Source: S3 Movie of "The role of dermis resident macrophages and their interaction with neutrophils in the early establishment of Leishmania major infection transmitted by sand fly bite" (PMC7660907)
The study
The authors let infected Phlebotomus duboscqi sand flies bite the ears of mice, then use flow cytometry and intravital microscopy of the skin to ask which phagocytes meet and take up the parasites.

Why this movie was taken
It is one example of a high dose transmission site, imaged in the ear dermis of a living, anaesthetised LysM-GFP mouse at about 3 h post-bite. Label colours: neutrophils green (LysM-GFP), RFP-expressing L. major (Ryan strain) red, blood vessels blue (injected anti-CD31), dermal tissue-resident macrophages (TRMs) white/grey (injected Manocept). Software analysis recolours parasites magenta if colocalized with neutrophils, cyan if not. Confocal z stacks of 6-8 planes (50-70 µm deep); methods give one stack every 45 s, and the text gives 140 min of imaging for this site. No clock or scale bar is visible in the two frames supplied; the first frame is almost black.

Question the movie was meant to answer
Which deposited parasites colocalize with neutrophils, where in the field, and does this change over time?

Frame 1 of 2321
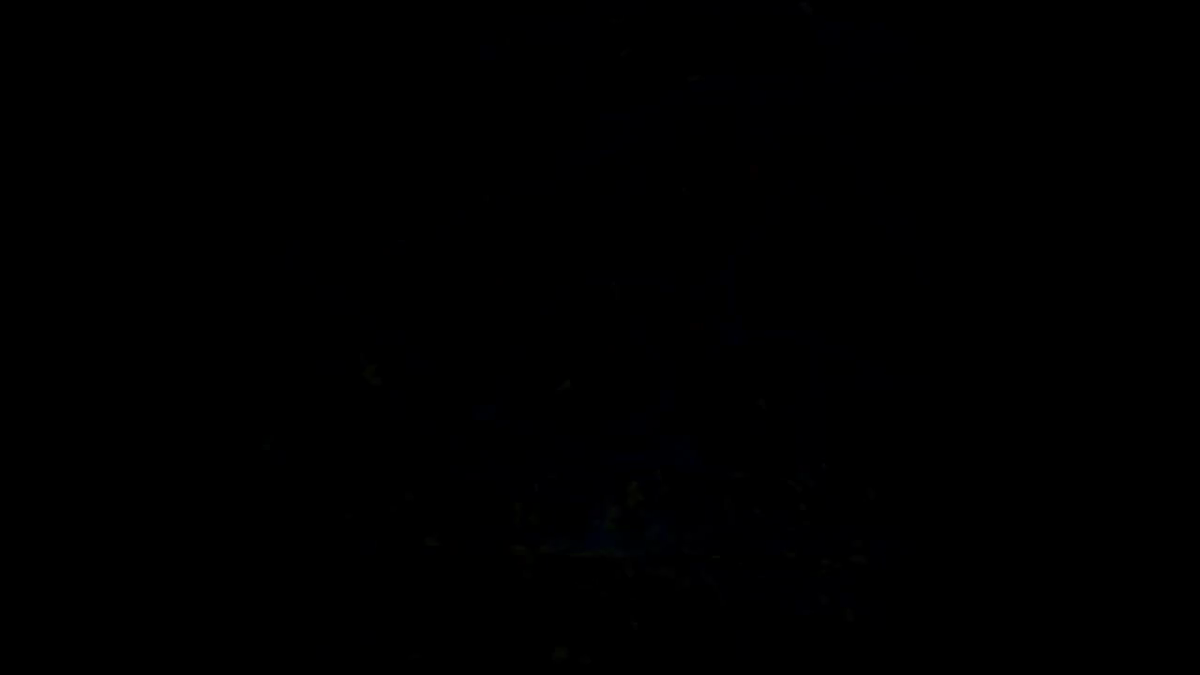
This is living ear dermis about 3 h after an infected sand fly fed. The fly cuts small dermal vessels and drinks from the pool of blood, leaving *L. major* promastigotes in the wound along with saliva and gut material. From other work, tissue damage and fly-derived products, including a salivary protein (PMC8163758), draw neutrophils out of nearby vessels, and they swarm at the bite and engulf parasites. Mannose receptor-rich resident macrophages already line the dermis and can take up parasites without being recruited. The experiment asks which host cell a parasite meets, and whether that depends on its distance from the neutrophil focus.

At the start, CD31-labelled endothelium forms a branching vascular network. LysM-GFP signal is concentrated in one dense patch overlapping vessel label, probably neutrophils gathered at the bite, with a few isolated GFP-positive spots farther out. Faint RFP spots, probably parasites, lie near that patch and also well away from it, between vessels, so deposition may extend beyond the neutrophil focus. No Manocept-labelled macrophage network can be made out, so resident cells can't be placed yet. This frame is too dim to count parasites or judge colocalization, and signal overlap alone would not prove uptake.

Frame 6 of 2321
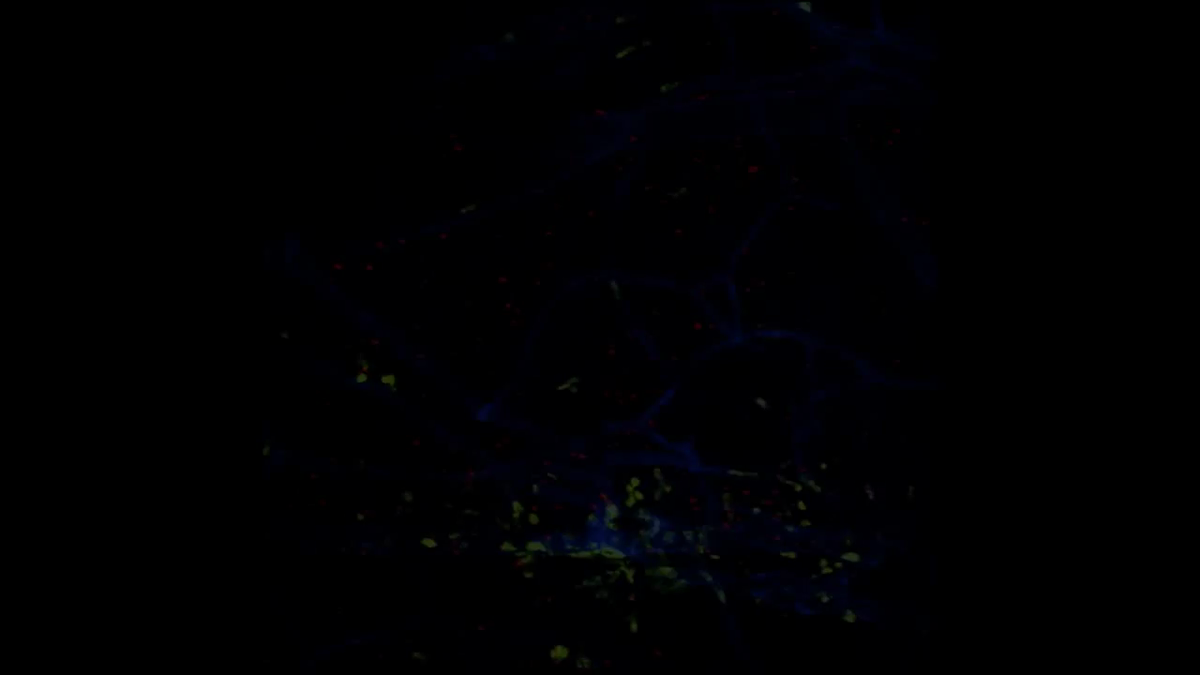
The deposit now proves far wider than the neutrophil response. Dozens of RFP-positive *L. major* lie singly or in loose groups through the dermis between CD31-labelled vessels, many with no GFP-positive cell beside them. GFP-positive cells are concentrated in and around the vessel-rich patch, with a few outliers. The movie is fading in, so these cells became visible rather than arriving, and neither recruitment nor parasite movement can be inferred.

The fly probably spread parasites through a blood pool or by repeated probing, whereas neutrophils converge on damage and are sparse elsewhere. Parasites among the clustered cells could therefore be captured early, while distant ones would remain free or meet resident macrophages. The hazy CD31 signal in the patch may reflect leaked antibody or labelled platelets and leukocytes at injured vessels.

Manocept marks a dense mesh of dermal cells at another bite site filmed in this study, but no such mesh shows here, so this view says little about macrophages. Mixed signal or autofluorescence still prevents judging uptake.

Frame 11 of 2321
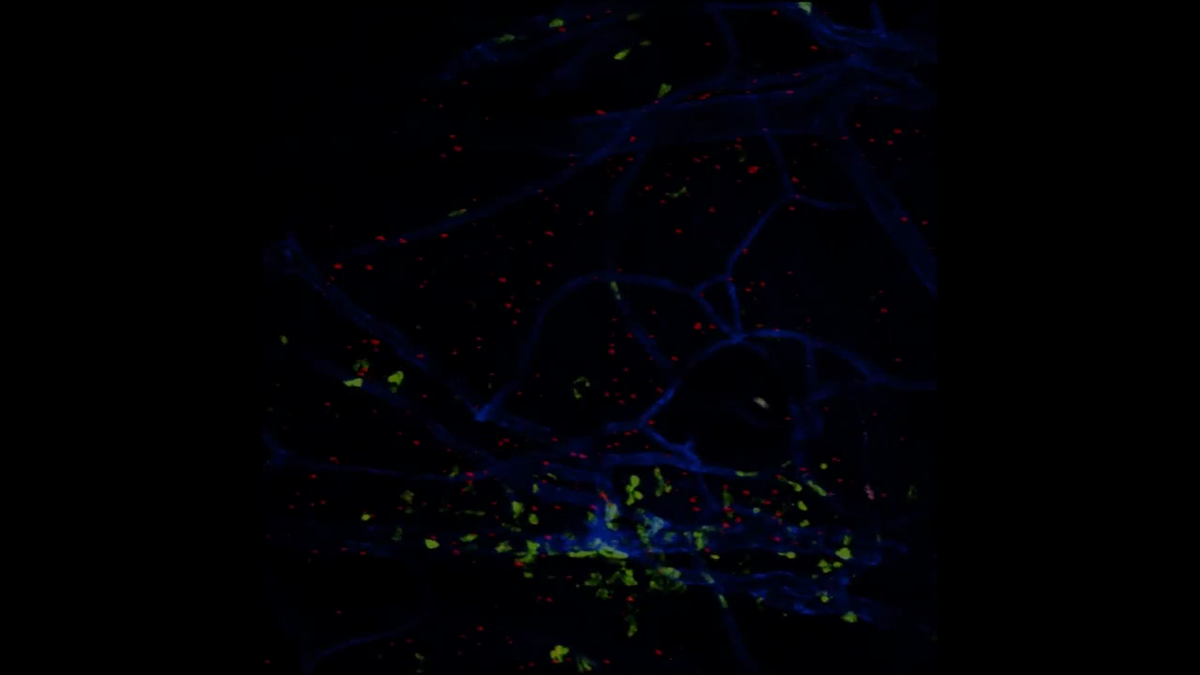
The first real motion here is neutrophils changing shape among parasites that stay put. An isolated GFP-positive cell inside a vascular loop goes from a forked body to an open, ring-like outline, and a curved cell or group bordering a gap in the CD31-rich core becomes more compact. Such reshaping probably reflects actin-driven probing or slow crawling by activated neutrophils, though cells shifting through the imaged depth could look similar. Most other GFP-positive cells hold position, so I see no net convergence on the bite.

Recognisable RFP-positive parasites keep their places between vessels. Perhaps matrix traps them, or they already sit in unlabelled or dim cells. The extra parasites and brighter cells come from the continuing fade-in, not arrival.

Some GFP-positive cells lie lengthwise along capillaries, probably inside or against them, a possible supply route. A few parasites touch neutrophils in the core and at the outlying pair, but contact does not show uptake.

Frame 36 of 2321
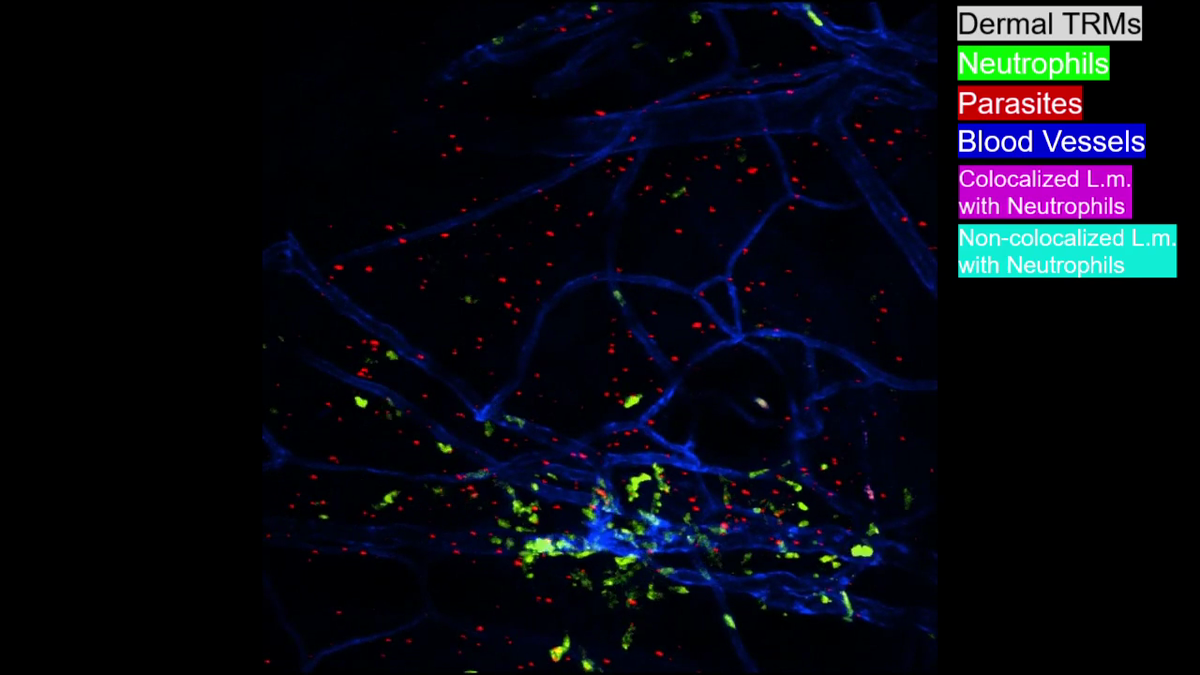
Neutrophils are now clearly crawling and regrouping, while *L. major* stays where it was deposited. Beside the outlying parasite group, the earlier GFP-positive cells are replaced by others at new positions, yet the RFP-positive parasites remain. Contact there was therefore brief and did not carry that group away, though uptake of an individual parasite can't be excluded. The reshaping cell inside the vascular loop drops out of view, and a compact cell later appears beside the nearby capillary branch; these may or may not be the same cell.

At one flank of the CD31-rich core, scattered neutrophils gather into a dense clump, and a smaller one forms at the opposite flank. This revises my "no convergence" reading, at least locally. Attractants such as LTB4, which sustain swarms in other tissues (PMC7372224), may be acting here.

One neutrophil group below the core overlaps persistent RFP signal, a candidate for uptake. An isolated pale cell inside another vascular loop stays put; it could be a resident macrophage, but its pale tone adds up several channels, so autofluorescence is equally possible.

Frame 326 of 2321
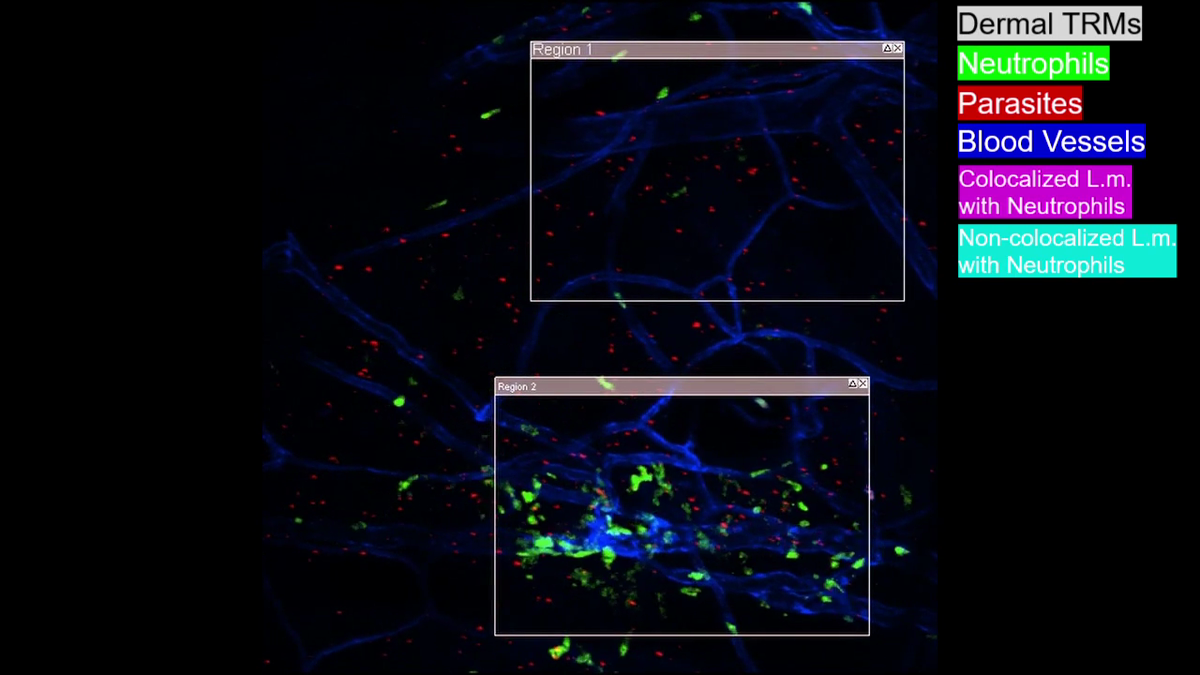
Neutrophils extend their swarm beyond the damaged core, but most of the deposit stays outside it. The flank clump breaks up while cells mass on the core's outer flank; a new cluster then forms at the capillary fork bordering the core, grows and spreads into the parasite-dotted dermis beside it, and stray cells reach the gap toward Region 1. Cells probably relay attractants such as LTB4 and crawl in from the core or exit nearby vessels; the source isn't resolved. Some RFP-positive parasites there now overlap GFP signal, so capture may increase locally as the swarm reaches stationary prey. Farther away, solitary neutrophils appear at changing positions along and between the large vessels without clustering, and most parasites keep their places. The pale cell in the vascular loop also stays put, which fits either tissue residence or a fixed autofluorescent object.

The current neutrophil pattern closely matches the early one, including the curved group at the core, so the recording has probably restarted and the swarm has not retreated. The boxes now contrast a neutrophil-poor deposit (Region 1) with the swarm (Region 2).

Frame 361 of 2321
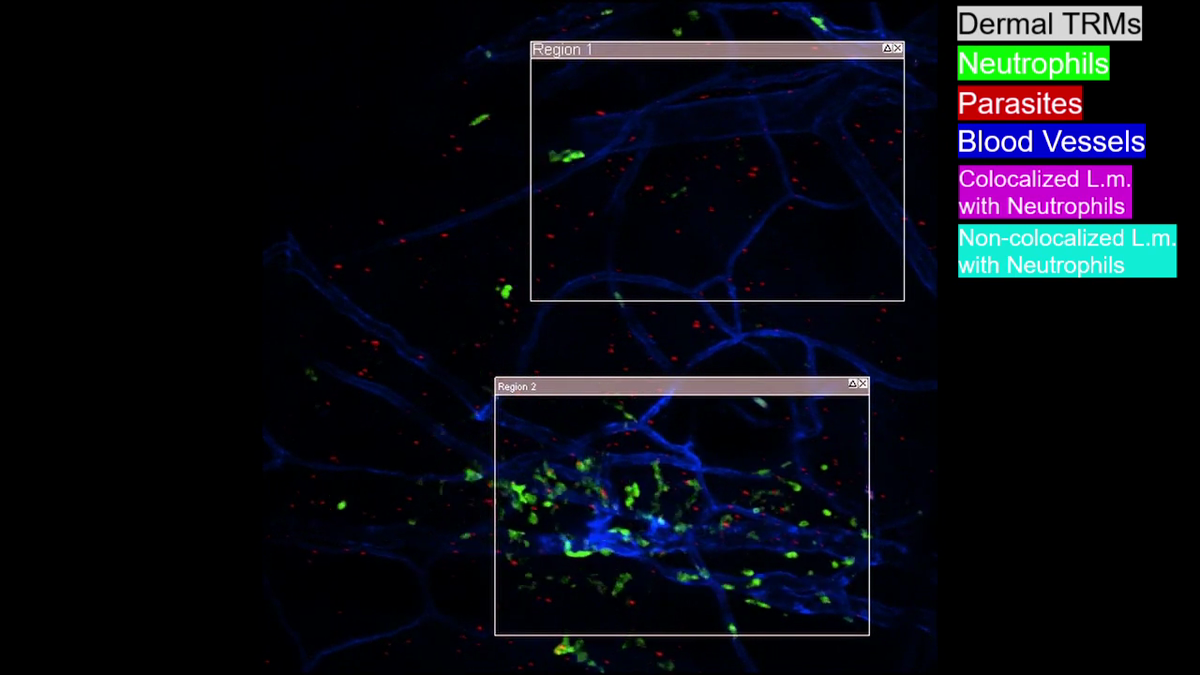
Neutrophils outside the swarm are actively patrolling, and the swarm itself is loosening and rearranging. Two solitary GFP-positive cells approach each other along the same vessel branch at the edge of Region 1 and meet as a paired body. Their steady, opposite paths argue against passive carriage by blood flow. Each probably crawls along the vessel, inside or outside its wall, though the stack can't say which. A third neutrophil brightens and moves through the neighbouring dermis, possibly rising from deeper tissue.

At the core, the dense flank clump thins to a curved band hugging the vessel edge. The cluster above it draws out into a slender file, then becomes compact and patchier. Cells also spread through the dermis on the core's outer flank, so local regrouping explains this better than net growth.

Most recognisable *L. major* hold their places even as neutrophils pass through Region 1. Neutrophil movement therefore probably sets most encounters, leaving distant parasites rarely contacted; passing close by is not evidence of uptake.

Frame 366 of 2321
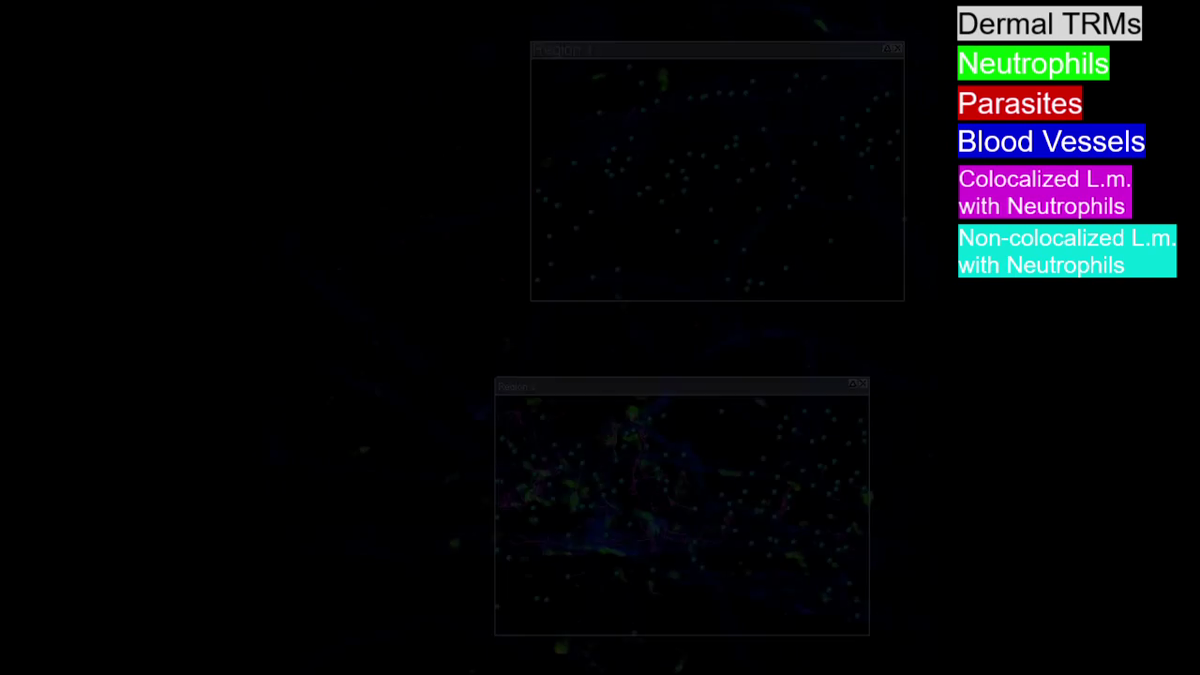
The two zones now separate by which parasites meet neutrophils. In Region 1, the software marks dozens of *L. major* through the dermis, and essentially all those I can make out are non-colocalized, which fits a deposit that neutrophils patrol but rarely engage. "Non-colocalized" doesn't mean free, because resident macrophages could hold some of these parasites.

In Region 2, colocalized signal appears among the GFP-positive cells around the core and on its flank, yet many non-colocalized parasites lie close by. Being inside the swarm therefore doesn't guarantee capture; neutrophils probably have to touch each parasite.

Some colocalized signal forms thin, winding strands, possibly tracks of parasites carried by crawling neutrophils. If so, my view of parasites as stationary holds mainly for those not associated with neutrophils.

The view has cut to the analysis and is fading in, so the rearranged neutrophils and darkness aren't rapid biological change, and no trend in uptake can be read yet.

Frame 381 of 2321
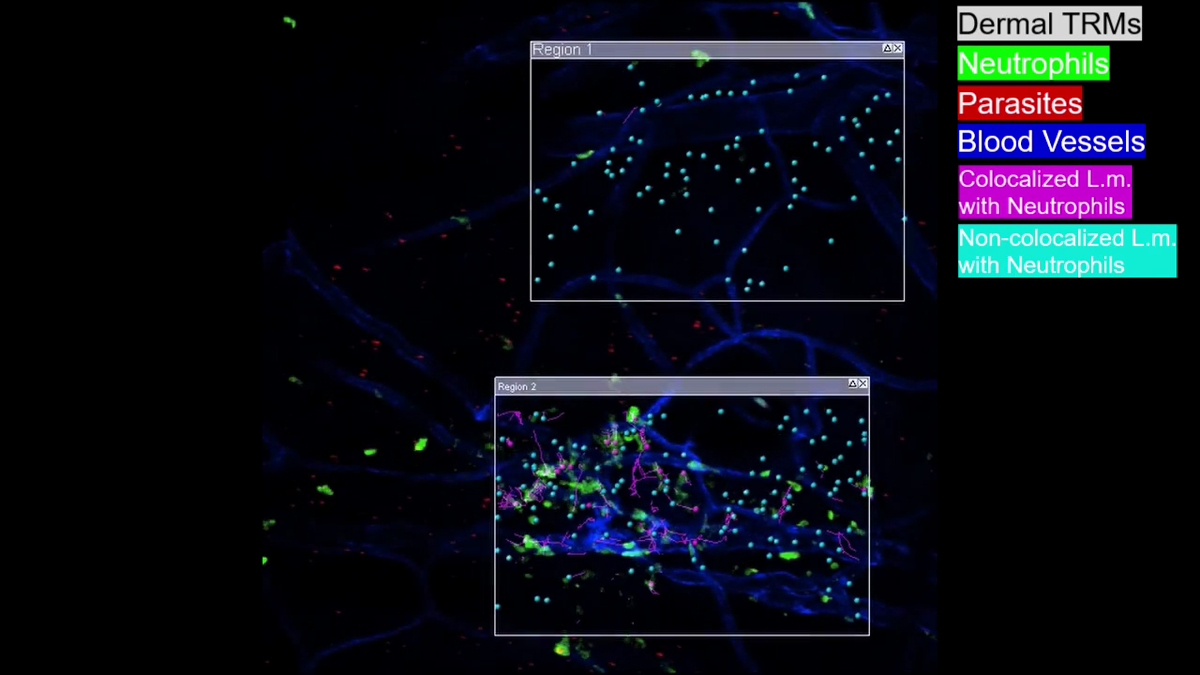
Parasites associated with neutrophils appear to travel, while the others stay put. In Region 2, colocalized *L. major* sit on winding tracks among the GFP-positive cells, which fits crawling neutrophils carrying them. Several tracks run along the vessel through the core, so carriers may be following its wall; others double back locally, as expected of cells searching within a swarm. Around them neutrophils change position and shape while non-colocalized parasites hold still, which argues against tissue drift over this interval. The tracks alone don't prove carriage, because software that links one contacted parasite to the next would draw similar paths.

Many non-colocalized parasites remain between these tracks, and they dominate the outer side of Region 2, so capture stays patchy. One short track in Region 1 corrects my reading that essentially none colocalize there: a rare encounter can occur far from the swarm.

The tracks were already drawn as the view faded in, so they probably summarise a longer period, and their growing visibility isn't rising uptake.

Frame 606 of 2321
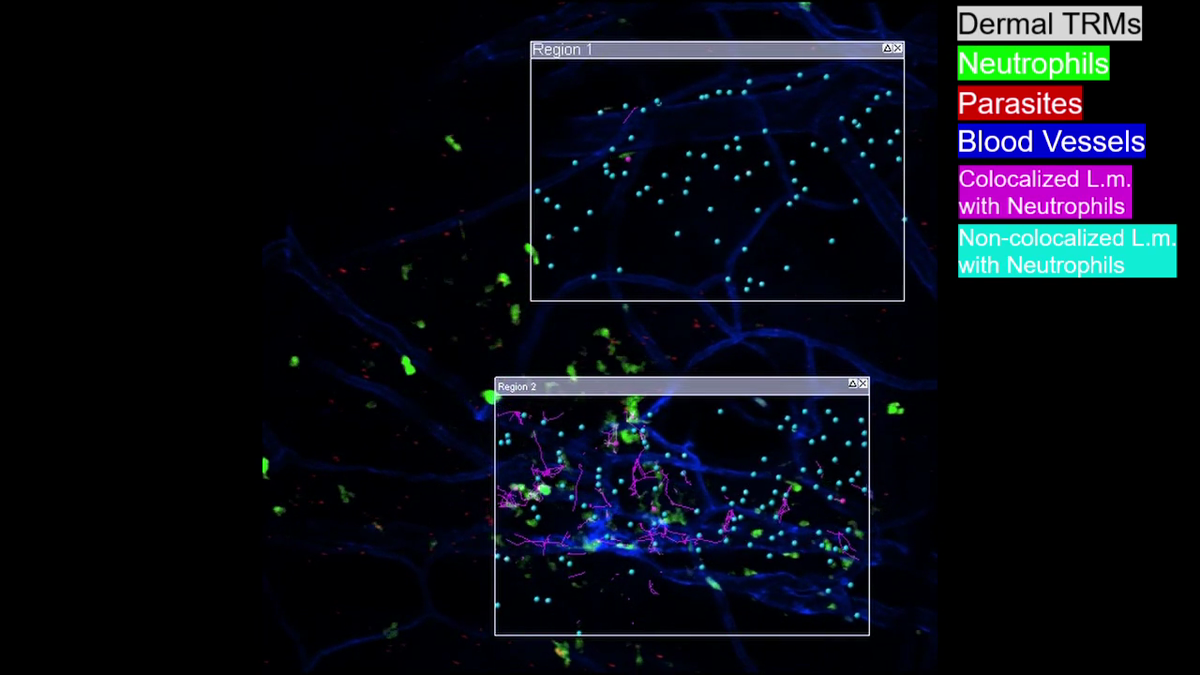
The swarm is dispersing from the damaged core while neutrophils spread into the surrounding dermis. Cells first gather at the outer corner and edge of Region 2, then GFP-positive cells scatter across the gap toward Region 1 as the band along the core vessel thins. The outlying cells stay bright, so general bleaching doesn't explain this. Cells probably leave as swarm attractants weaken, although new recruits could also supply the outer cells.

Non-colocalized *L. major* become sparser around the core but largely persist in the neutrophil-poor side of Region 2 and in Region 1. This local loss could reflect uptake or carriage by neutrophils, but no matching rise in colocalized parasites is clear; shifts in depth or lost detection remain possible.

One Region 1 parasite is now marked colocalized beside a small GFP-positive cell, reinforcing that distant encounters are rare. The track pattern barely changes as cells rearrange, supporting my view that it summarises a longer period.

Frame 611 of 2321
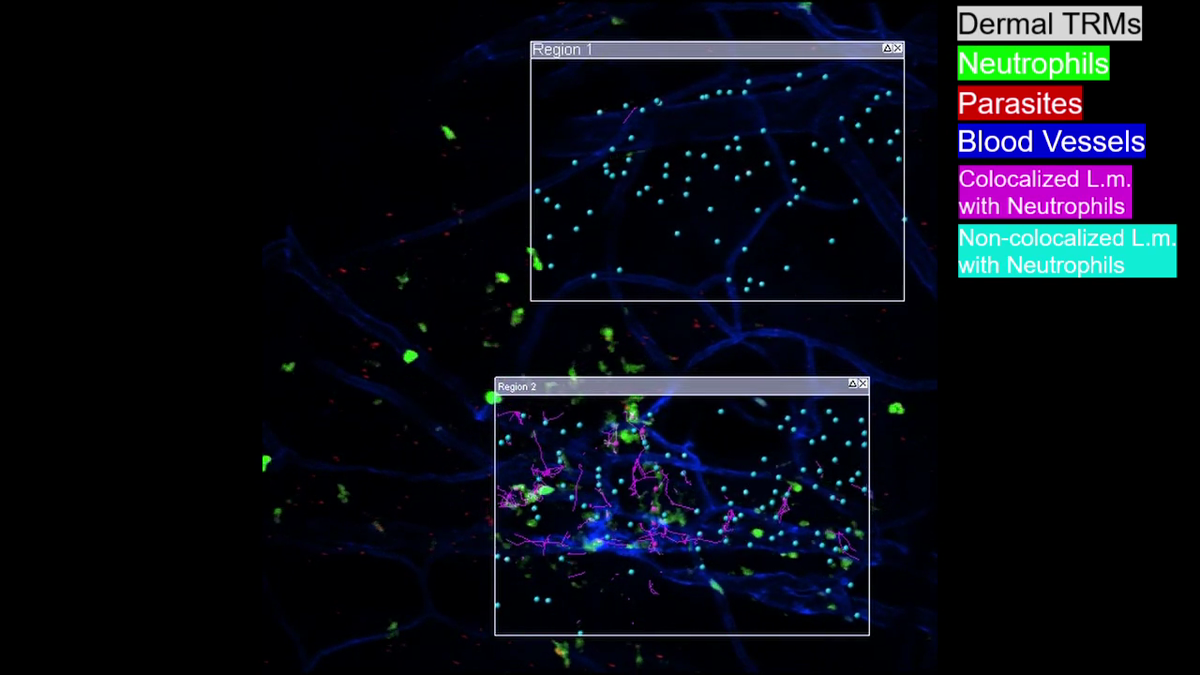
A neutrophil encounter in Region 1 ends without carrying the parasite off. The *L. major* marked colocalized last time now reads as non-colocalized at essentially the same spot, with only a faint sliver of GFP signal still beside it. The neutrophil probably touched or passed over the parasite and let go. A small depth shift or signal near the software's threshold could also flip the label, so this corrects my use of that parasite as evidence of a distant encounter: contact was brief at most, and stable uptake is unlikely.

Between the regions, neutrophils keep remodelling over what is probably a single imaging step. A two-lobed cell beside a vessel pulls into a compact body, and others stretch or shift by about a cell length or less, as expected of actin-driven crawling. A rounded cell at the corner of Region 2 stays put, so motility varies. Nearby RFP-positive parasites hold position, and the dispersed pattern shows no clear further spread.

